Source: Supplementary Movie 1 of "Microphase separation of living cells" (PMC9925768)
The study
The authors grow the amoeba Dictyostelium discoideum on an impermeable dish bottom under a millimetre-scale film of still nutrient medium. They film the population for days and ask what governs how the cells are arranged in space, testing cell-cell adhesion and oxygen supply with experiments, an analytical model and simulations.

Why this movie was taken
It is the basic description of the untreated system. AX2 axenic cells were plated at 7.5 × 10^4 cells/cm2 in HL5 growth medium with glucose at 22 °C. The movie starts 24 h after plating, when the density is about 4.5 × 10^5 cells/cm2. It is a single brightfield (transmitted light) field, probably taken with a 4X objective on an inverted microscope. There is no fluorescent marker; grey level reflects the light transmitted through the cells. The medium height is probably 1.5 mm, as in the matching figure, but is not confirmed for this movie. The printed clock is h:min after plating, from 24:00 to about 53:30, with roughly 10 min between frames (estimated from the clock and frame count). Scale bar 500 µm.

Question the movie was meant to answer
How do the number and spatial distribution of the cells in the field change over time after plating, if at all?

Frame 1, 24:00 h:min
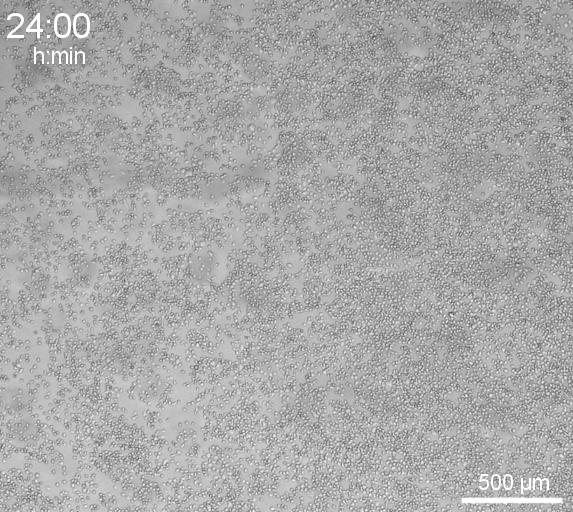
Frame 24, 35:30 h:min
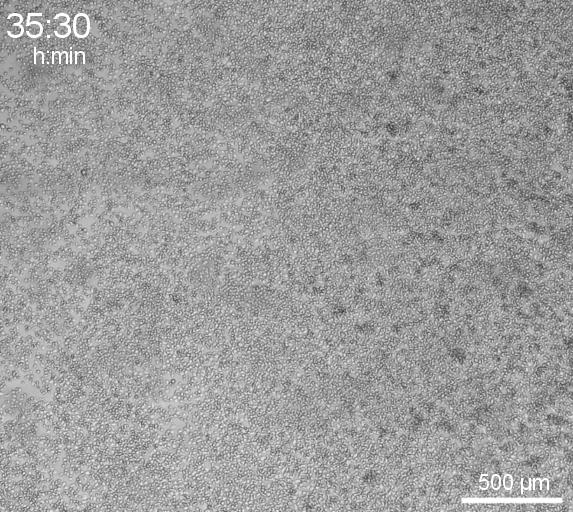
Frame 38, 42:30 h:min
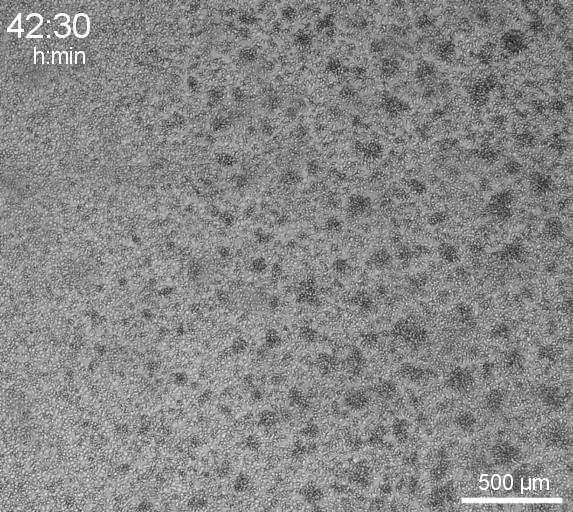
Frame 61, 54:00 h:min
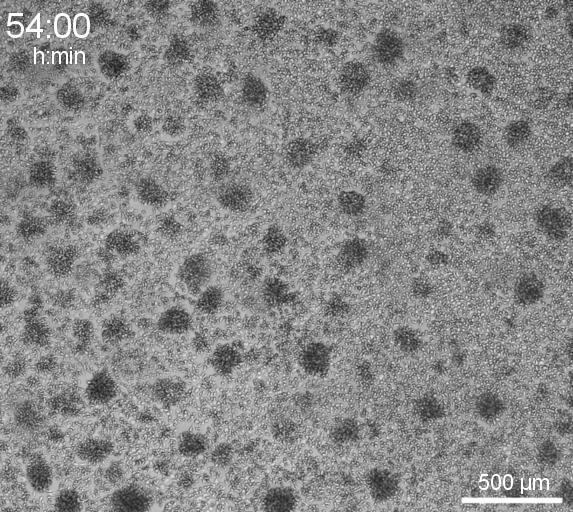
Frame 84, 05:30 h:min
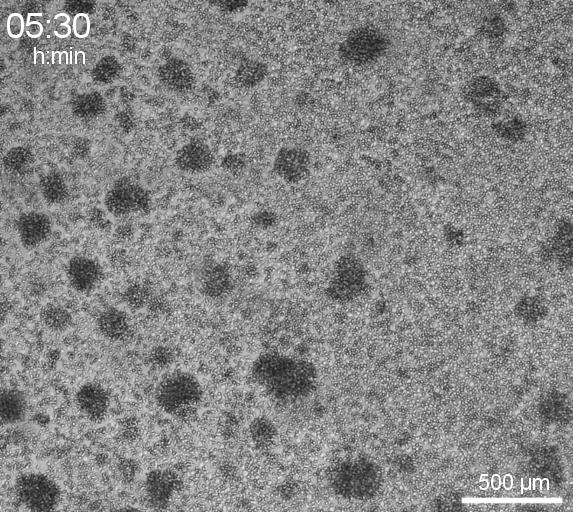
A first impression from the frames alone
Aggregation starts as synchronous on/off pulses about 2.5-3 h apart. Seen: clumps fill the dense side at 34:00, are mostly gone at 35:30, and re-form strongly at 36:30 with bare floor between them. They are nearly gone at 39:00, return from 39:30, and look smaller and fainter again at 44:00 than at 42:30. The whole dense region switches together, which single-clump instability does not explain. Successive onsets are roughly 3 h apart. Inference: this could be a delayed feedback (clumping changes oxygen consumption or supply, which feeds back on cohesion), convection of the medium, or an external disturbance such as temperature, opening of the incubator or illumination. Three or four events cannot establish a period.

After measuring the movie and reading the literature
Amoeba clumping starts, partly reverses, then resumes
In one filmed dish, clumping of a crowded layer of amoebae swept in twice from the denser side behind a dark edge, clearly fell back by about half once, and then resumed for good; the cause was not measured.

What is missing comes first. No oxygen or temperature record, no second dish at onset and no sampling finer than 30 min exist here, so the cause and the reproducibility of what follows are untested. Everything below is one field of one dish.

Clumping does not begin once and for all. On the dense side, clump number goes 70, 33, 74 at 36:30, 39:00 and 40:30, and clumped area of the whole field 47%, 26%, 46%. That is one clear partial reversal. The earlier one, at 34:30-35:30, is weak: clumped area falls from 9% to 2-4%, but clump number recovers to 21 against 22, with the clumps displaced upward. The two later dips overlap a large brightness sag and jump, and the 46:00 dip is absent in clumped area. So of four 'off' episodes, one is firm. No period is supported (p = 0.33).

Blocks of the dense side change together (r = 0.73, null 0.07), less so after 47 h and hardly after 59 h; a shared onset trend may inflate this. The region does not switch as one. In both advances before 39:00 a darkened edge comes in from the right, about 0.7 mm in 30 min and 0.9 mm in an hour, and in the second a bared floor and clumps follow behind it. The fitted edge did not fall back at 34:30-35:00, only at 35:30, and in 4 of 5 bands.

The edge outruns the published aerotactic corona, so a change of conditions passing over cells fits better than migration; a threshold contour crossing a density gradient would look the same. Oxygen is the natural candidate: the paper's constants put anoxia at 7.9e5 cells/cm2, against onset at 7.5e5. Three things count against it. An earlier consumption value would put the threshold near 2.8e5. An 8 h doubling crosses a narrow window fast. In Movie 5 lower oxygen shrinks established clumps rather than starting them. I put oxygen at 60% and do not know what drives the reversal.

The paper partly has this: its caption says 'transient loose aggregates', and Supplementary Fig. 1B plots one on-off-on, uncommented, about 3 h early on my reading. What is left as new is the moving edge and the shared timing. The other full onset plotted there does not fall back to zero, under a thinner film.

The decisive test is floor oxygen and temperature every minute or two across onset in several dishes.

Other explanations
1. Intrinsic delayed feedback (near-anoxic cells use less oxygen, oxygen recovers, clumps dissolve). For: consumption drops abruptly below a few uM. Against: no significant period; 1 clear reversal only; the 1 other full onset curve plotted (0.85 mm) does not return to zero. 15%.
2. External disturbance near threshold. For: field-wide synchrony, irregular timing, later brightness events in the same recording. Against: temperature stated constant; no brightness jump at 35:30 or 39:00; no log. 45%.
3. Flow of medium. For: curved, tilting edge. Against: flow not visible, thin film. 20%.
4. Focus or illumination. For: explains the 43:00-46:00 dips and Movie 4 dips as well as biology does. Against, for 34:00-39:00: stable frame, bare floor opens. Under 5% for 36:30-39:00.
5. Independent melting of single clumps. Against: block r = 0.73, null 0.07, with the trend caveat. 5%.
6. Aliasing of a faster cycle: not excludable at 30 min, since consecutive-frame correlation is only 0.04-0.14 at 36:30-38:00.

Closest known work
PMC9925768 (source, opened): the nearest. Plots one on-off-on of aggregate size and calls early aggregates transient. Left as new: the dark moving edge, the shared timing over the dense side, and that the reversal is partial.
PMC8378850 (eLife 2021, passages opened): self-generated hypoxia drives a steady outward ring of Dictyostelium; cell migration, no reversal described in the passages seen.
PMC8650612 (Biondo 2021, passages opened): corona at 2.2 falling to 0.67 um/min; fragmentation under hypoxia; no on-off clumping in the passages seen.
PMC8633776 (C. reinhardtii 2021, passages opened): oxygen-limited aggregation above a critical density, reversible, but switched by imposed light.
PMC11321643, PMC11148168: search listing only, not opened.

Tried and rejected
Fixed 2.5-3 h period: not significant. Whole-region simultaneous switch: maps show a moving edge. Stage shift: 2 px or less. Smooth-floor metric: zero everywhere, including frames with visible floor, discarded. Movie 4 as replicate of synchrony: dips follow illumination. Site memory between pulses: r -0.05 to 0.12, uninformative because consecutive frames are nearly as uncorrelated. Automated edge fit for the retreat: inconsistent across bands at 34:30-35:30, so the first retreat is weak. The 46:00 dip: absent in clumped area. Not run: replicate onset, oxygen or temperature log, finer sampling (no data).

